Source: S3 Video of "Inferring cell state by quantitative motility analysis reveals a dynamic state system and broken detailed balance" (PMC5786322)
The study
The authors wrote software, Heteromotility, that computes 79 motion features from tracked cell paths. They apply it to mouse embryonic fibroblasts, myoblasts and muscle stem cells in culture, group cells by how they move, and ask whether cells change group over time.

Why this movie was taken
It is one of two example movies of primary mouse myoblasts (from adult male C57Bl/6 limb muscle, passage 3-4), plated sparsely on sarcoma-derived ECM. Single panel, transmitted light (DIC, 20X), no fluorescent marker. The number beside a cell is the motility group assigned to it by clustering its motion features; coloured circles are positions visited by that cell (tracked by its centroid). Not every cell is tracked. Myoblasts were filmed with or without the growth factor FGF2; which applies here is not stated. Imaging was at 6.5 min per frame. The corner label (T17 to T93) appears to be a frame number, not a clock. No scale bar.

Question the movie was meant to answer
How do individual myoblasts move over several hours, and do cells given different group numbers move differently?

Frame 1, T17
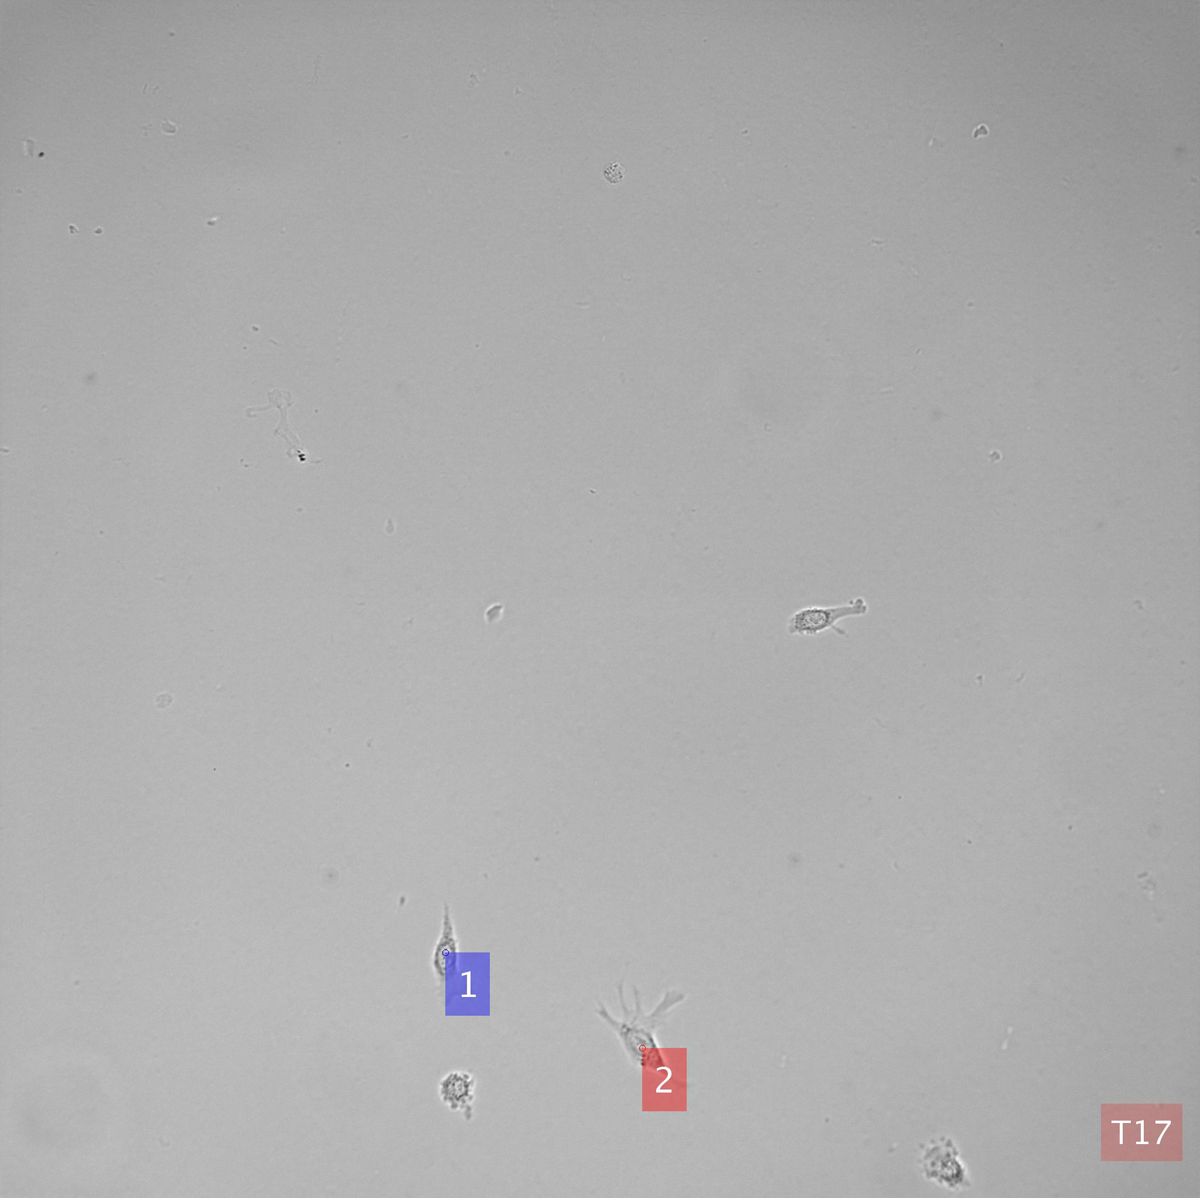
Myoblasts, the proliferating progeny of muscle stem cells, crawl as individuals before they align and fuse, and here they are plated so sparsely that the tracked cells touch no neighbour, so each path should mostly reflect the cell's own machinery. From work on crawling cells generally, actin polymerisation pushes protrusions forward, integrins grip the matrix (sarcoma-derived ECM is rich in laminin), and myosin II contraction pulls the body along and frees the rear. How long one protrusion stays dominant largely sets whether a cell travels straight, wanders or stalls; the experiment asks whether such differences sort cells into distinct motility groups.

Both tracked cells are already attached and polarised, but differently. The group 1 cell is a compact spindle with one tapering process, which could be a leading extension or an unretracted tail. The group 2 cell spreads about four processes from one side, the widest ending in a flared tip, suggesting several competing adhesion sites. An untracked myoblast is also elongated, while two rounded, rough-surfaced cells may be poorly attached, blebbing or dying. Each track holds a single position, so neither speed nor direction can be read yet, and the group numbers come from motion, not from these shapes.

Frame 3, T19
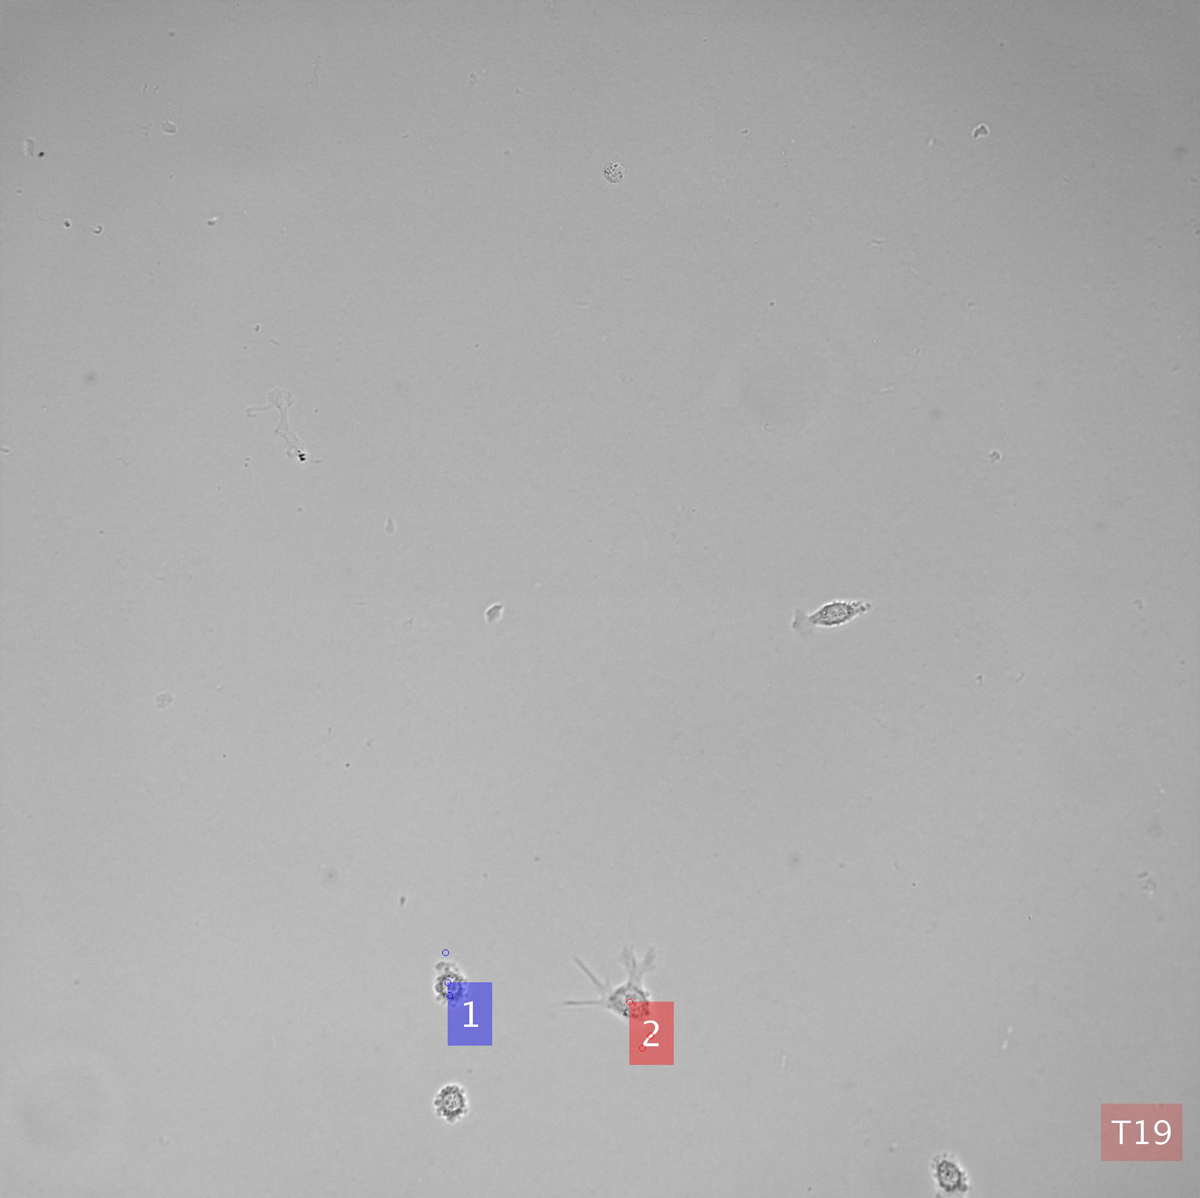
The myoblasts are rebuilding protrusions faster than their bodies travel, within about 13 minutes. The group 1 cell lost its tapering process while its body moved the opposite way, so that process behaved as a tail. It then rounded up, rough-surfaced and probably blebbing, and slipped slightly back, as if contraction had outpaced new adhesion.

The group 2 cell moved about one body length toward its fan of processes. Its first step was small, while a thin process still extended behind it. The larger step came as that rear process disappeared, consistent with myosin-driven release of a rear adhesion, though contraction is not seen directly. Its front was remodelled at each frame, ending with two thin processes to one side and forked ones ahead.

Correcting the earlier suspicion that they might be dying, both rounded untracked cells elongated and then became compact again, so they look alive and actively changing shape. Two steps per track cannot yet separate the groups.

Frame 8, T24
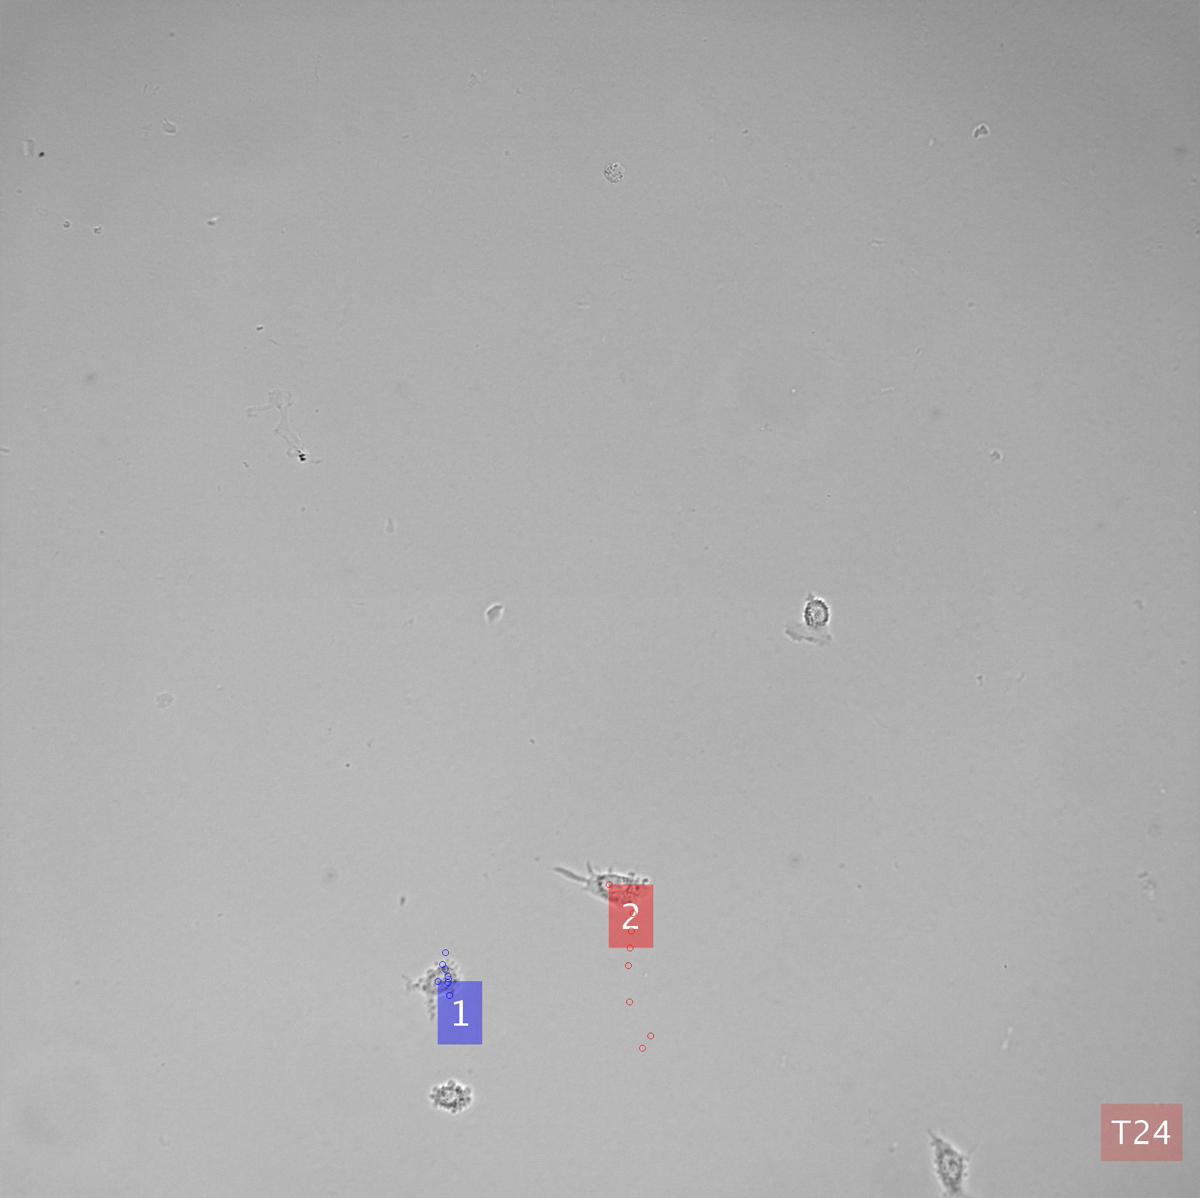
The two tracked myoblasts now differ in how well their protrusions are coordinated. Over about 32 minutes, the group 2 cell travels roughly three body lengths on a nearly straight path. It replaces individual processes at each frame but keeps them all on its leading side, so polarity outlasts any one process. This revises my first reading: the fan worked mostly as one shared front rather than as competing adhesion sites. At the end one of its two main arms is lost, and the body lengthens and turns toward the survivor, probably because traction there is no longer balanced.

The group 1 cell alternates between sprouting processes on several sides and rounding up, and its centroid shuttles within about one cell diameter, suggesting that it lacks a stable front.

The untracked myoblast below it stretches into a long two-ended spindle, then collapses within one frame almost where it began. Shape change alone therefore does not produce travel. Since groups were assigned from motion, two cells illustrate the difference but cannot test it.

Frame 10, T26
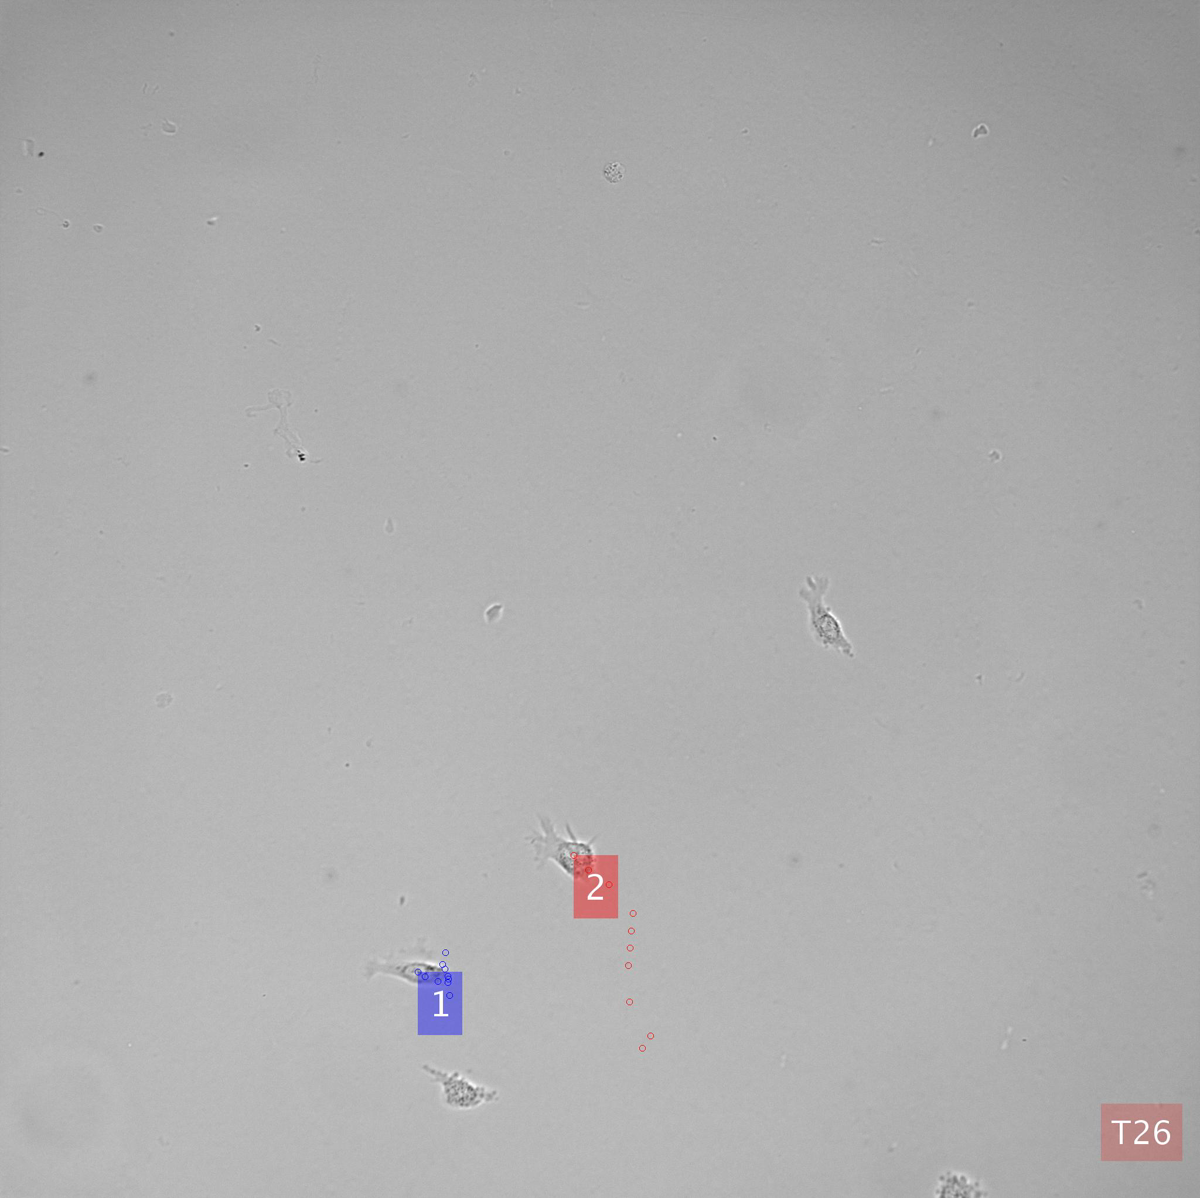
Both tracked myoblasts now advance with a front on one side, so the contrast between them narrows. The group 1 cell consolidates its scattered processes into a single thin arm with a flared tip, which then broadens as the body lengthens behind it. Its centroid makes two small steps toward that arm, together about half a cell width. I would therefore soften my claim that it lacks a stable front: it can polarise, at least briefly. Spreading at the tip probably builds new adhesions that let contraction pull the body along.

The group 2 cell turns by remodelling its front. Its long arm shortens, and a fan forms between the arm's direction and the old heading. By T26 webbed lamella joins several processes, and the body has followed diagonally about one body length.

An untracked myoblast to their side shows weaker polarity memory: its flat protrusion disappears, it becomes compact and knobbly, then extends a broad process on the opposite side with little net travel.

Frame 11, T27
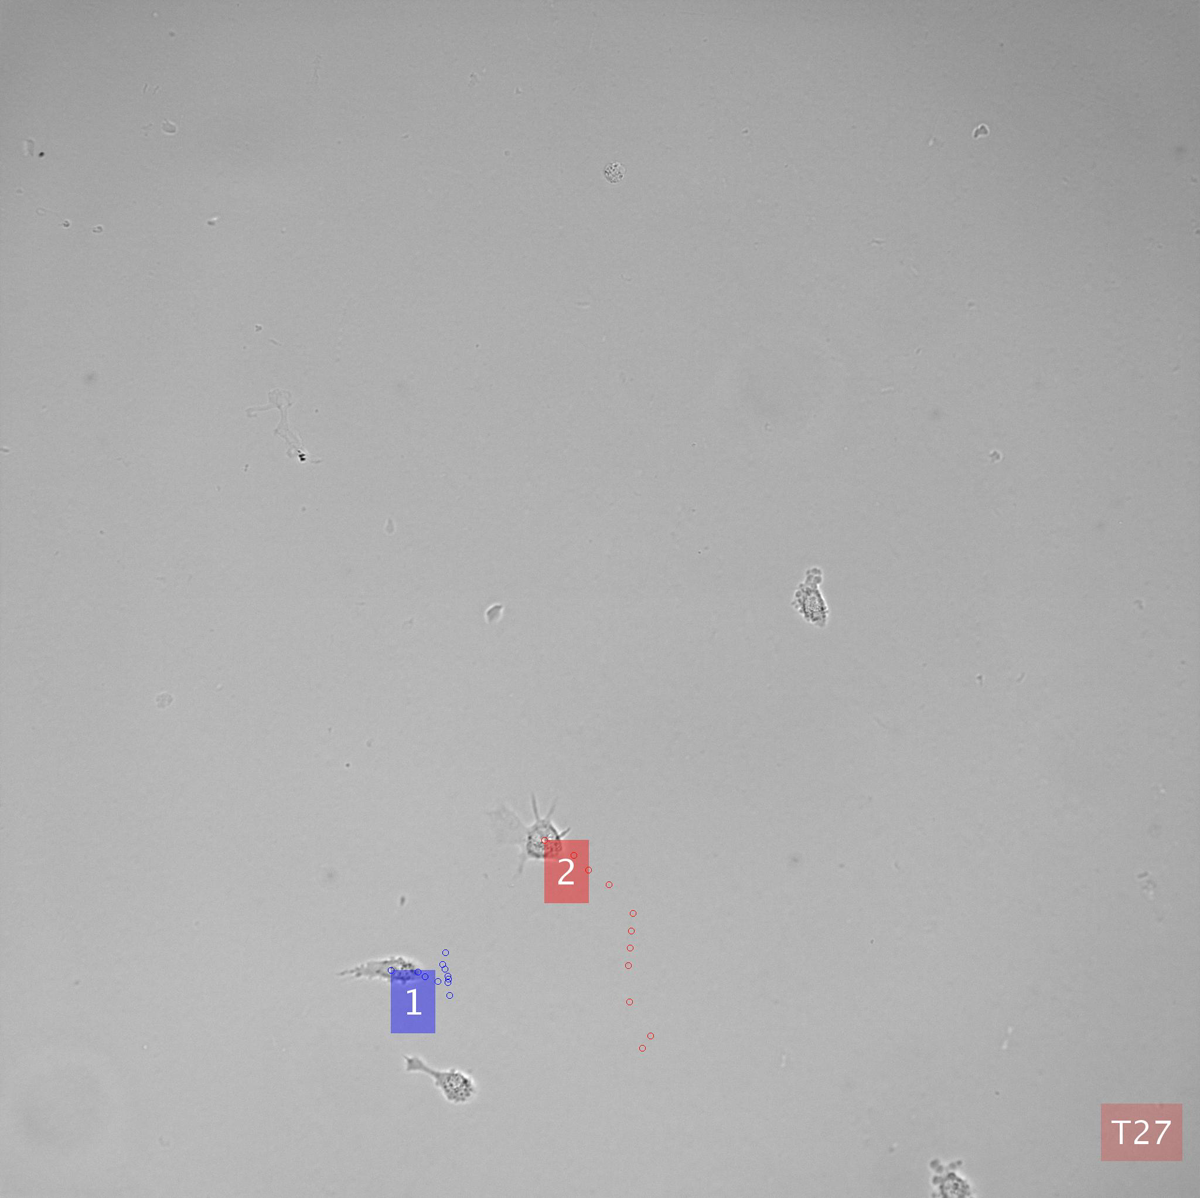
The group 1 myoblast turns its new polarity into real travel. In 6.5 minutes its centroid advances about a third of a cell length toward the arm, more than in either of the previous two steps and almost as far as the group 2 cell moves. Its tip moves forward too, so the whole cell translates rather than just stretching. The flared tip narrows to a point and the outline turns knobbly, probably blebbing as contraction raises internal pressure. One step at similar speed suggests the two cells differ more in how long a direction lasts than in top speed.

The group 2 cell keeps its diagonal heading while its body rounds up. Thin spikes now radiate on several sides, but a thin flat lamella extends only on the leading side, so that sheet is more likely than the spikes to mark the front.

The untracked myoblast below loses one of its two processes and flares the tip of the other, becoming one-ended with little travel so far.

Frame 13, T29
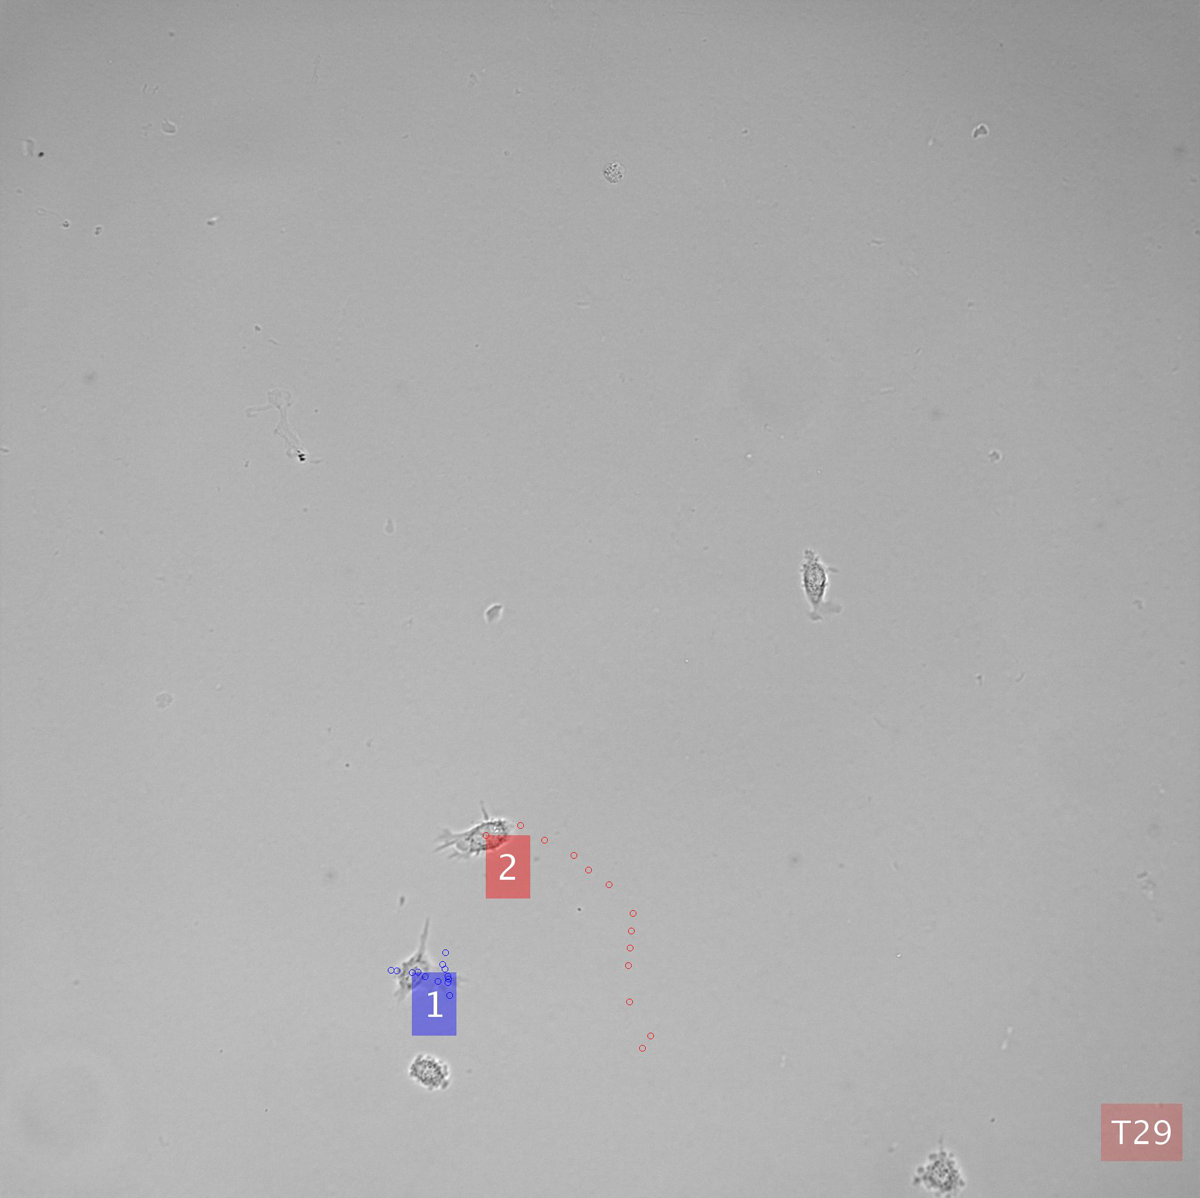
The group 1 myoblast loses its new front and reverses, so its polarity lasted only about three steps (roughly 20 minutes). Its arm retracts while the centroid barely moves, leaving a rounded, rough-surfaced cell. It then sprouts processes on several sides, the longest roughly at right angles to the old arm, and its body shifts back over its own path. The arm's adhesions probably failed under contraction, letting other sites compete to become the front.

The group 2 cell keeps going and curves further. Its flat lamella gives way to a fan of thin processes on the leading side, opposed by one long process behind. Once that process disappears, the body lengthens and takes its larger step, again consistent with rear release. Its steps are now more than twice group 1's, so speed differs as well as persistence.

The untracked myoblast below pulls its body toward its flared tip and becomes compact, advancing over half a cell width: here the protrusion did produce travel.

